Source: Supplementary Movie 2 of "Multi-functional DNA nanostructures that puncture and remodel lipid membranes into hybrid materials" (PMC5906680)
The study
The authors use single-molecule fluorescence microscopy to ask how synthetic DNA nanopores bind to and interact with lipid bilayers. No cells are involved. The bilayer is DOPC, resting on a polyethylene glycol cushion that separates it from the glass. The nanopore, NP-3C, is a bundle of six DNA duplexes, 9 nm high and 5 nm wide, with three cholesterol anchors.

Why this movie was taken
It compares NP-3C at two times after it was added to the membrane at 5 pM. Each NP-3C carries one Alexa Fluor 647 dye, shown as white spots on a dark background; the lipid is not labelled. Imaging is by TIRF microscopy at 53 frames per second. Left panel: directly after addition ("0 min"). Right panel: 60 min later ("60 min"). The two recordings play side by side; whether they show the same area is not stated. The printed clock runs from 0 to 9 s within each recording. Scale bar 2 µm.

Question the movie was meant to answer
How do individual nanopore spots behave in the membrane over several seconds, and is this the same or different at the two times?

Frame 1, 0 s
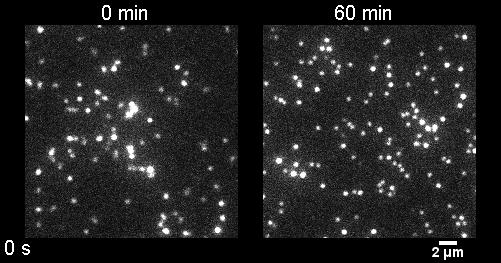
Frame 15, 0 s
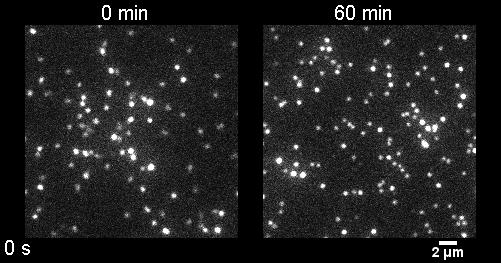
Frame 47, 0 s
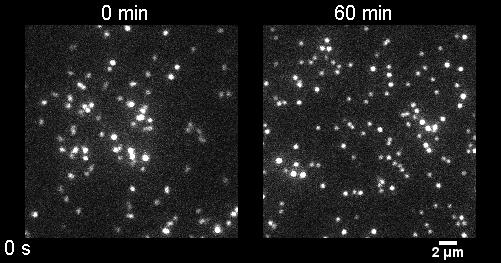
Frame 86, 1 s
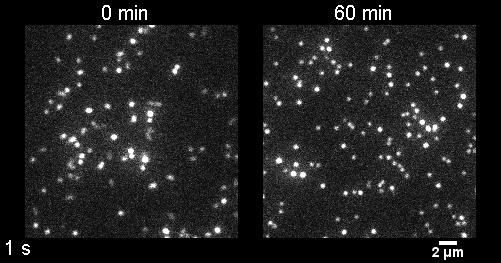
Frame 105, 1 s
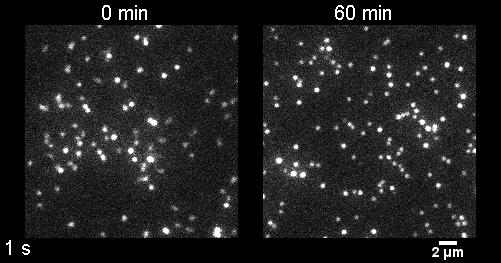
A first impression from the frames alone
Intermediate mobility seen early is almost absent at 60 min: pores are either arrested or nearly free. The 0 min field holds fixed, creeping and fast spots together. At 60 min almost every spot keeps its position for the whole recording, while two rovers still cross micrometres at close to the early rate. Drag from a pore reaching into a PEG cushion should slow pores gradually and leave many slow movers. Near-complete arrest beside undiminished rovers looks more like a switch: firm contact with glass, dense PEG or a defect, possibly after insertion. The bilayer stays fluid along the rovers' paths, so it has not solidified as a whole. The comparison of drag and contact is inference.

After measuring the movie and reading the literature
Most DNA pores end up stopped, not slowed
In the one recording made an hour after adding DNA pores, 90 of 97 long-followed spots stand still to within 10 nanometres while two long-lived rovers keep their early speed, but a few spots still creep, and the creeping spots seen at the start were mostly confined to a crowd and a thin line.

The decisive tests for a switch could not be made or came out against it. There is one NP-3C recording at 60 min and none between. In the early panel I found no pore stopping on an empty place in 27 held segments. So a switch is inferred from end states only.

The end state is real. At 60 min, 96% of localisations belong to held spots, against 9% at 0 min. Of 97 spots followed for at least 450 frames, 90 jitter by no more than 10 nm beyond localisation error. In the 95 stillest the median MSD is flat to 300 frames, in a test that recovers injected motion as slow as a hundred-thousandth of a square micrometre per second. Two long-lived rovers move at 1.8-1.9 um2/s, against an early median of 1.57, so the bilayer along their paths is fluid. NP-1C does not arrest in this way.

The picture is not strictly two-state. 29 of the 97 exceed their own noise band, most by a few nanometres, and two clearly creep. A few places alternate between held and creeping. Intermediate windows fall from 98 of 1333 to 42 of 2662, but among what still moves they rise from 9% to 62%.

The early creepers need a different reading. In this movie 41 of 98 windows lie in a bright crowd and 19 on a straight streak along which pores run. Elsewhere it is 38 of 1046, inside the 3.2-4.4% that six simulated movies of only fixed and freely moving spots return. Eight added slow spots would have been seen. The streak may be a lipid nanotube, as the paper describes; there is no lipid label. In Movie 1, however, early NP-3C creepers are scattered over several places, so this local pattern should not be generalised.

The paper already reports the main result. Fig. 3a,b plots over 80% mobile becoming over 80% stationary, with about three rover tracks left, and the text names friction with the fatty-acid membrane anchors and clustering. Membranes directly on glass stay mobile, against glass as the catch. What is added is the jitter of held pores, the unreduced speed of the rovers, and where the early creepers lie. Sudden slowing in single tracks is known for perfringolysin O. Cause is untested here. Single-track diffusion coefficients at several times between 0 and 60 min would decide whether capture is one step.

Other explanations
(a) Graded drag from the PEG cushion, leaving a spread of slow pores. For: the paper says 'increased friction' and has a 1.06 um2/s component (39%); early creepers exceed simulation in both NP-3C recordings; about 2-5 of 97 spots at 60 min are slow rather than fixed. Against: 90/97 within 10 nm, no broad slow population. About 15% as main cause.
(b) Whole membrane solidified. Against: the rovers. They sample only their own paths, so a local defect elsewhere is not excluded. About 4%.
(c) Glass contact. For: about 8-11 fixed sites already at 0 min. Against: the paper's bilayers directly on glass stay mobile at 120 min. About 12%.
(d) Tracking artefact. Fast spots missed? Only 2% of 60 min localisations fall outside tracks >=20 frames, and a simulated 60 min movie gave 98.5% of windows below D 0.01 against 97.4% in the data. Slow spots are somewhat under-counted. About 4% for the arrest.
(e) A general intermediate population at 0 min, later lost (first reader's framing). For: Movie 1 scatter. Against: Movie 2 outside crowd and streak is 3.6%, inside the simulated 3.2-4.4%. About 15%.

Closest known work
PMC5906680 (source, opened) is nearest: same recording, same mobile-to-immobile change, same proposed cause. Left as new: only the jitter measurement, the unreduced D of the rovers, and the place of the early creepers.
PMC10086847 (opened, passages): perfringolysin O complexes show sudden drops in diffusion independent of growing stoichiometry. Same: step-like slowing. Differs: protein pore, droplet interface bilayer, slowed not fixed, seen in single tracks, which this movie does not give.
PMC13329991 (opened, passages): multi-anchor DNA origami free, confined or immobile in living cells, immobilisation dependent on anchor number. Differs: cells, actin, nanodomains.
PMC5056435 and PMC11155251: search listings only, not opened.

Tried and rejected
Search for capture events, came out against a visible switch: 0 of 27 held segments at 0 min, 1 of 39 in Movie 1, 3 of 158 at 60 min; intensity traces at 12 early sites show most occupied throughout. My first statement that held spots sit at the error floor was too wide: it had left out 2 of 97, and 29 of 97 exceed their own noise band. My first statement that early creepers are a local matter holds for Movie 2 but not for Movie 1. Brightness as cause: bright rover (119) matches bright fixed spots, display saturates, not used. Corralling of the faint rover: one fragment, too few data. First tracking run gave no output, replaced. Cannot be run here: time points between 0 and 60 min, longer PEG, free-standing bilayer, a second NP-3C 60 min field.

